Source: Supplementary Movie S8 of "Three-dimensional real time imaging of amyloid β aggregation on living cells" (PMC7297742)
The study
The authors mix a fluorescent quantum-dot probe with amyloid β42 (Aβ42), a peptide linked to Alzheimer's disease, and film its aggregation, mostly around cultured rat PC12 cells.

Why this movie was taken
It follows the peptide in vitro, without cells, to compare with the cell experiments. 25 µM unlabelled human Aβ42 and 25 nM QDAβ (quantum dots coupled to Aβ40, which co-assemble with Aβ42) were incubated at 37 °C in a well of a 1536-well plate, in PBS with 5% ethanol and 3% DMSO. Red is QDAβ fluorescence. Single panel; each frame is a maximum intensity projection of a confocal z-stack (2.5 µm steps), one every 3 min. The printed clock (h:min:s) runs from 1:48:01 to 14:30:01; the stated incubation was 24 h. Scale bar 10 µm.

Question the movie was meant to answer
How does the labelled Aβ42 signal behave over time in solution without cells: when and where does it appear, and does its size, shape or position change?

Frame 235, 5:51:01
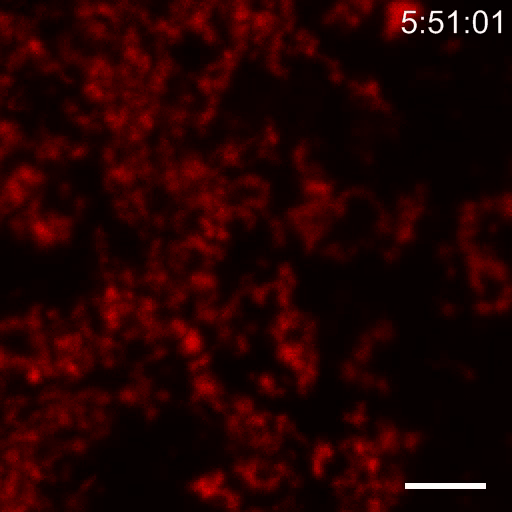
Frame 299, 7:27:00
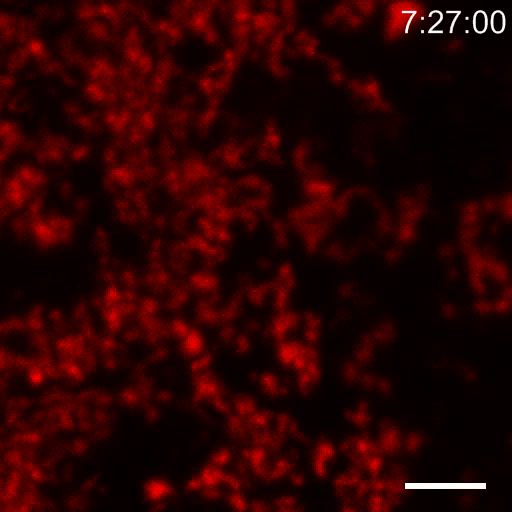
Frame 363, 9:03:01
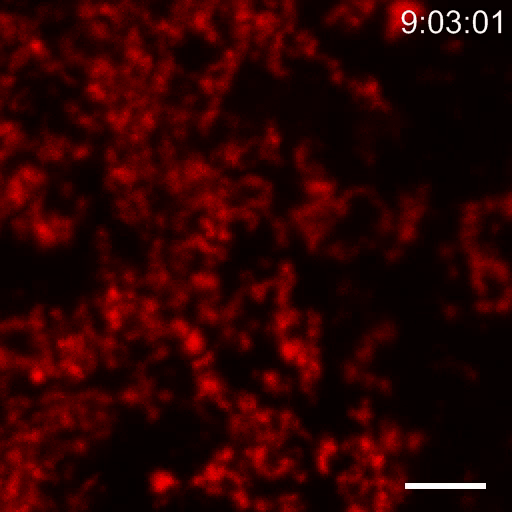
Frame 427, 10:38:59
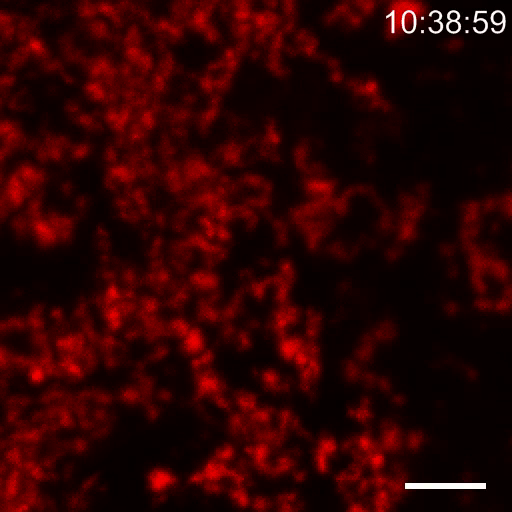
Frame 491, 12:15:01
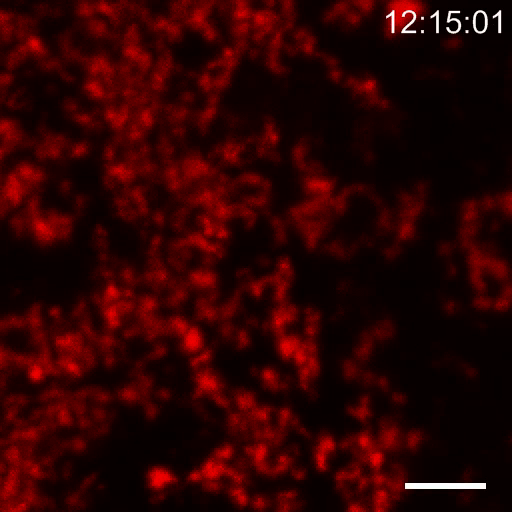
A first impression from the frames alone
The deposit seems to contract after assembly slows, with displacement increasing toward the lower edge. From about 5 h the clump below the central particle appears to move closer to it, shortening the spacing by roughly a tenth by eye, while the lower-edge clump moves further in the same direction and the top hardly moves. The notes read this as creep of one weakly anchored part. A displacement that rises with distance from the top would instead suggest graded strain, as when a gel compacts as its contacts mature. Much of it occurs while labelled signal is nearly level, so it could be physical maturation that intensity curves miss. Tilting or settling of an out-of-plane branch, flow, or slow thermal drift could look similar.

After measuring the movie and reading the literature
Late-arriving amyloid branch shifts without overall contraction
In one cell-free well, pieces of fluorescent amyloid that came into view hours after the main deposit kept shifting by about one to two micrometres while the older deposit stayed still, and the distances inside the shifting branch showed no overall shrinkage, so gel-like contraction is not supported.

What cannot be tested comes first: there are no z-stacks, only one field in one well, and no other cell-free movie. Cause is therefore inferred.

The movement the first reader noticed is real. After removing a common field drift, the upper mesh, far left, central particle and an isolated right-hand deposit stay within about a pixel. The gap between the particle and the clump below shrinks from 46.3 to 42.3 pixels between frames 203 and 575, and the lowest clump travels about 15 pixels, close to 2 µm.

It does not look like gel contraction. Displacement is stepped: about one pixel over most of the branch between frames 257 and 385, then five or six at the lower clumps, and later nearly flat. Among ten distances within the branch, three shorten by more than a pixel, three lengthen and four do neither. The fitted branch scale is 1.000 to 1.004 in each interval, while an artificial 3% contraction is recovered correctly. Most branch motion comes before the signal plateau, although a creep of about 0.2 µm remains in the last 4.8 hours.

The history of the pieces is a better guide. Of 45 patches with almost no signal at 4:12, 43 move later; of 229 already well established, 7 do. These patches overlap and represent chiefly one branch plus its lower clumps, and this comparison was chosen after a cruder one separated movers poorly (36 of 81 abrupt against 44 of 306 gradual). All three timed arrivals in the moving region are abrupt, and all six late blocks end up much slower than they began.

Several results go against a simple settling story. Nine of 57 late patches stayed still, including a ring piece on the right. No block slows strictly in every interval, and all five branch blocks speed up again near frames 329-365. One internal distance grows by 3.8%, so the branch deforms somewhat. Lower clumps first close up, then part. Overlap with an older cluster makes one block ambiguous.

I infer that preformed aggregate enters the imaged volume, attaches loosely and repositions. The source paper does not report it: Fig. S8 shows stills and intensity, and its legend says morphology did not change from 5 h, which is locally incorrect. Precipitation of solution-formed aggregate onto a bottom deposit was already described with this probe (PMC2794548). What is left is a measured sideways shift in one field: a caution that part of a regional intensity rise can be arrival rather than growth.

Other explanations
1. Gel-like contraction with graded strain (about 5%). For: shorter particle-clump gap, bigger lower-edge shifts, clump-to-clump shortening at the lower edge (lowest pair -10.7%). Against: 3 branch pairs shorten and 3 lengthen; branch scale 1.000-1.004; stepped profile; neighbours static.
2. Tilt or swing of an out-of-plane branch (a form of the leading account, not separable without z). For: abrupt brightening with a fixed neighbour. Against pure tilt: no net foreshortening of the branch after frame 203.
3. Stage or thermal drift alone (below 2%): real and common to the field, but removed; 222 of 229 established patches stay within 2 px.
4. Focus drift shifting oblique objects (about 7%): may add to the late creep. Sharpness changed little in static patches, but fell in two of the branch blocks between 203 and 257 and not in others; inconclusive.
5. Correlation peaks biased by brightening or overlapping layers (about 5%): static patches brighten without moving, but overlap affects the right-lower cluster.
6. Flow pushing a tethered branch (about 6%): not excluded, especially with the second speed-up near frames 329-365.

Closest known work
Nearest: PMC2794548 (opened by keyword), an earlier paper with the same QDAβ probe: 100 µM Aβ42, aggregates on the glass bottom, deposit growing upward as Aβ aggregated in solution precipitates on top. Same: solution-formed aggregate joining a bottom deposit. Left as new: only the measured sideways shift of late pieces, seen in one field.
PMC7139405 (opened by keyword): QD 3D imaging of Aβ, tau and α-synuclein; no such motion in the passages returned.
PMC9953743 (opened by keyword): lysozyme fibril gel clusters versus sheets; no post-assembly motion in the passages returned.
PMC9299832 (opened by keyword): synthetic supramolecular gel that shrinks on ageing, expelling about 58% of its water; precedent for contraction in another material.
PMC11508868 (not opened): serum amyloid A version of the QD assay.

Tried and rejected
Chained tracking accumulated 0.4-0.5 px of error and lost dim patches; replaced by direct templates. Pooled affine fits of the lower region gave about -3.5% principal strain with residuals of about 0.9-1.5 px, mixing blocks that moved differently; block-level fits show no net shrinkage. My first wording 'near-rigid' was dropped after pair counts showed both shortening and lengthening. My first arrival test, largest single brightening step at any time, separated movers poorly (36 of 81 versus 44 of 306); it was noisy for dim patches and counted arrivals from before 4 h. The second test, signal already present at 4:12, was chosen afterwards and separates them well, so it is post hoc. The early Y-shaped deposit could not be followed once covered (correlation 0.71 falling to about 0.3). Searches found no amyloid contraction report.

